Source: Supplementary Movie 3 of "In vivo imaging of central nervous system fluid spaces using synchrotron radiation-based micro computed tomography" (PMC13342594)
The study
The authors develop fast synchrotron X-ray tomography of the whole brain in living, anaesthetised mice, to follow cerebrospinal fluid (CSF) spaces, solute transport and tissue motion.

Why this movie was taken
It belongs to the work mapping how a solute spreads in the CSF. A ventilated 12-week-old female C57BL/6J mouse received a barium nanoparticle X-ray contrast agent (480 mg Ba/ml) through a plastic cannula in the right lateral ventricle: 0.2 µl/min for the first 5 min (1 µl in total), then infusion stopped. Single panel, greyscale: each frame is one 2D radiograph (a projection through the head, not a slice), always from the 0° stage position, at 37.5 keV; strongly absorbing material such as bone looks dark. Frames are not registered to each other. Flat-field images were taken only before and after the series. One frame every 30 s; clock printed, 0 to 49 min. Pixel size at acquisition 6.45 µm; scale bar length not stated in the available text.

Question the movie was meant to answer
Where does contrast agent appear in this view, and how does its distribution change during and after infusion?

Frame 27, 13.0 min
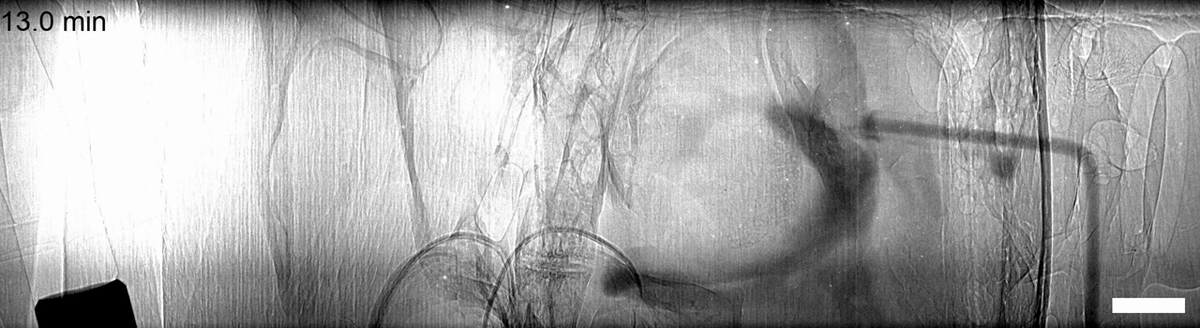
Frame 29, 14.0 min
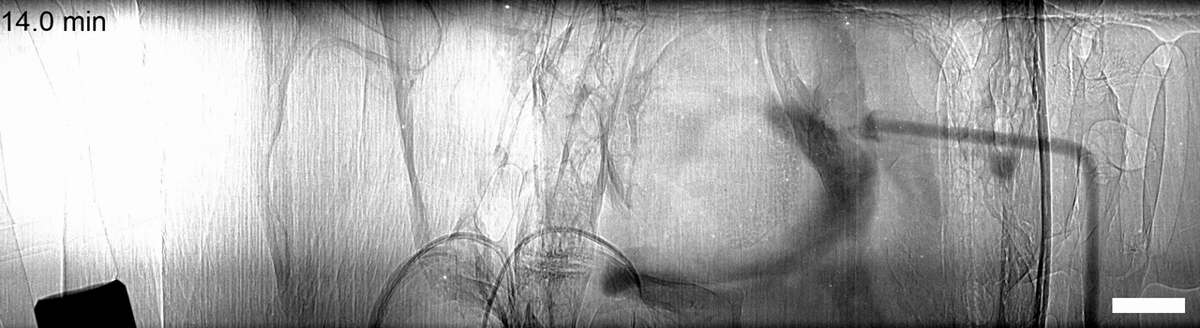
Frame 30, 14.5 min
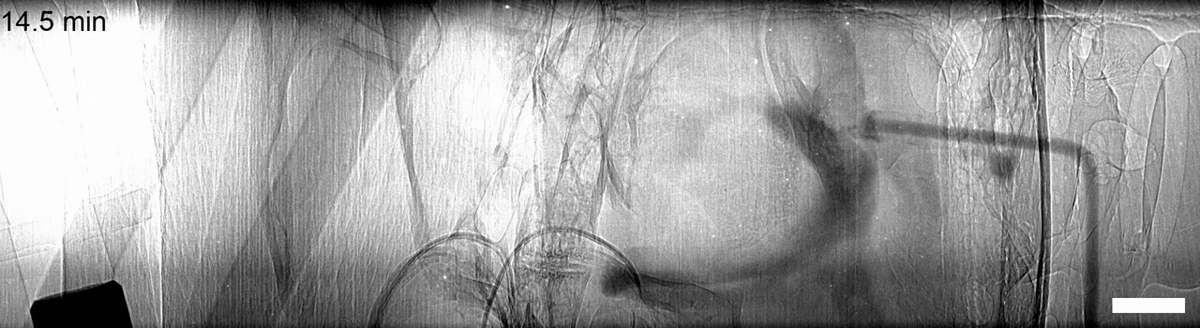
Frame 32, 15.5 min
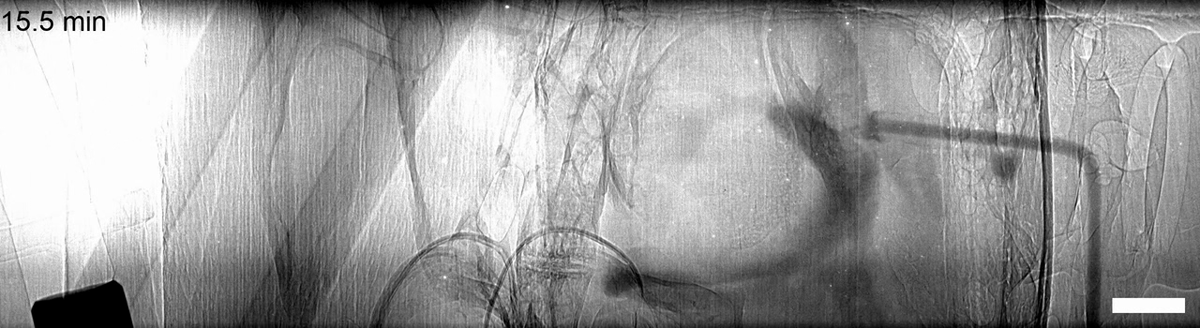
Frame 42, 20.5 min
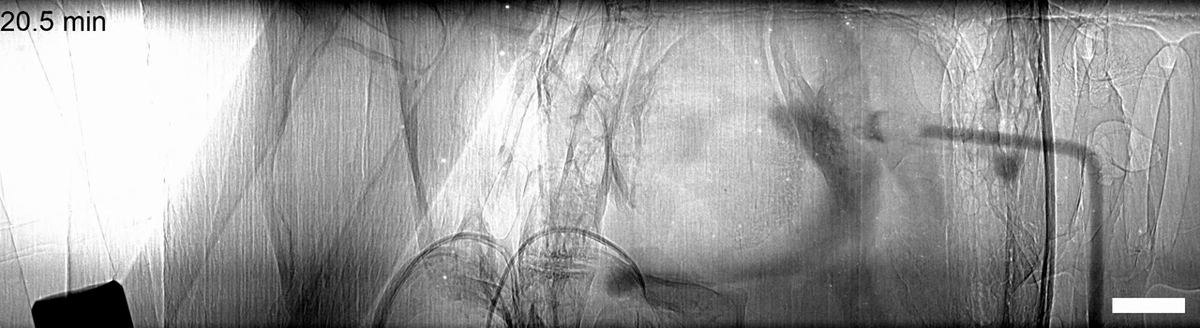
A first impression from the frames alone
Two-phase loss: a rapid drop of the infused side, then a slow washout shared by all chambers. Frames and earlier notes: the infused side loses about half its added absorption between 9.5 and 13 min, then all chambers fade together with a half-time near 17 min from about 20 min. Inference: the first phase is probably redistribution or pressure relaxation, and the second probably CSF turnover. A 17 min half-time means about 4% per minute of a well-mixed volume, so with the labelled volume it would give CSF throughput in one living animal. The slower loss reported for the ventral third ventricle would be a useful departure from a single mixed pool.

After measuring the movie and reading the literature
Two-speed contrast loss is real, already reported
In one mouse, contrast at the infusion point in a brain ventricle roughly halved within four minutes, mostly by spreading elsewhere, and then faded slowly; the paper already plots this, and the slow fade cannot safely be read as a cerebrospinal fluid production rate.

Everything about the timing here comes from one mouse. The causes that the first reader proposed, pressure relaxation and CSF turnover, could not be tested, and the only other mouse with a lateral-ventricle series shows no washout.

In that one mouse the infusion point is brightest in contrast at 9-9.5 min and loses about half by 13 min. This is visible in radiographs and in the registered slice. After scaling and background correction the radiographs give a loss of 38-46%. The rate then slows gradually.

The drop does not belong to the whole infused ventricle. Its caudal horn gained, as did the left and third ventricles. The site kept 54-62% while the whole field kept 79-84%, under all four usable scalings. Local spreading after delivery stopped is therefore the likeliest larger part. But export is not small: in the difference map losses exceed gains. Backflow into the cannula, noted by the authors, looks too late and too small.

The slow fade is real, not beam drift, because the slice background is flat. A half-time of 16-17 min fits three of four regions; the infused side gives 28 min. That curve is distorted: it jumps by about 28% as contrast leaves the cannula in the slice, while the three other regions stay smooth. The radiographs show only about 3% at the same time, within their own null range, so reconstruction streaks are the likely reason. A smaller jump at 20 min is weak, since one infused sub-region has null steps as large.

CSF throughput cannot be read from 17 min. Half-times lengthen, the regions do not stay level, labelled volume was not measured, and the outlet leaves the field. CSF flow remains a plausible main cause, by inference only.

The source paper already plots these curves and describes a fast then gradual decline, shared with the opposite ventricle. It states that no replication was done. MRI studies report ventricular clearance over tens of minutes, depending on anaesthesia and age.

What remains is technical. The visible barium, 0.92-1.41 mg, is nearer the supplementary table's 2.5 ul than the text's 1 ul, though the scaling fit is poor. Sinking of dense contrast in an upright mouse is possible but untested, and gains in higher regions and a nearly still centroid speak against it as the main force. This is an ordinary, already reported result with useful cautions.

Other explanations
(1) Pressure relaxation at infusion end (0.1 as main cause of phase 1). For: the rise continues to 9 min although infusion nominally lasted 5. Against: no pressure or volume measured; other regions gain. Untested.
(2) Backflow into cannula (<0.05). For: caption says contrast is pushed back after 9.5 min, and tip absorption falls from 10 min. Against: the clear front leaves the tip only at about 19 min; horizontal-limb volume about 0.06 ul, using my 170 um lumen estimate.
(3) Sinking of dense contrast (contributor, 0.3). For: upright mouse drawn; peak 7.5 per cm is roughly 370 mg Ba/ml by the paper's calibration at 40 keV, not 37.5; lower horn gains. Against: rostral block, left and ventral third ventricles gain too, and the centroid moves only about 3 px down. Untested.
(4) Beam drift (<0.05 as main cause). For: radiograph background drifts. Against: flat slice background while chambers fall threefold.
(5) Streak shadow (distorts the infused-side slice curve, 0.85; not the cause of the early drop). For: jump as the cannula empties in the slice, absent in radiographs. Against as cause: radiographs show the early drop.
(6) Barium settling, uptake or aggregation: untested.

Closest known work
Nearest: PMC13342594 (source, opened): same mouse, same two-rate decay plotted. Left over: half-times, approximate mass budget, the streak jump.
PMC12224956 (opened, passages): MRI, 2.5 ul into mouse lateral ventricle; GadoSpin D down about 70-80% at 1 h awake or low-dose isoflurane, 30% at high dose, n = 6 per group, attributed to CSF bulk flow. Same: ventricular clearance over tens of minutes. Differs: tracer, method, no 30 s early phase in passages read.
PMC8855808 (opened, passages): 0.1 ul/min for 60 min; contralateral signal peaks near 40 min then falls, slower in older mice (7 young, 6 old), read as CSF turnover. Differs: long infusion, MRI.
PMC9753305 (title and abstract only): review of CSF production measurement.

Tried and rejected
Backflow as cause of first drop: front at tip until about 19 min.
Beam drift as cause of slow fade: slice background flat.
Single 17 min mixed pool: half-times lengthen; infused/left ratio runs 5.0, about 1.0 at 20-24 min, then 1.2-1.5.
Slower ventral third ventricle: not slower in the slice; the flat radiograph reading (0.10-0.12) is only about twice the background drift, so unsafe.
Movie 6 as replicate: left ventricle 218-221 at 21-23 min, dips to 207-213 near 33-35, ends 221-232, background steady; no washout. Infused 5 ul then 0.02 ul/min, different anaesthesia and site: speaks against generality, not a refutation.
Movie 4: some cisternal pools cleared in minutes, lateral pools lasted longer.
Scaling offset 0 gave no usable mass. Movies 1 and 5 not opened: neither follows contrast after infusion.

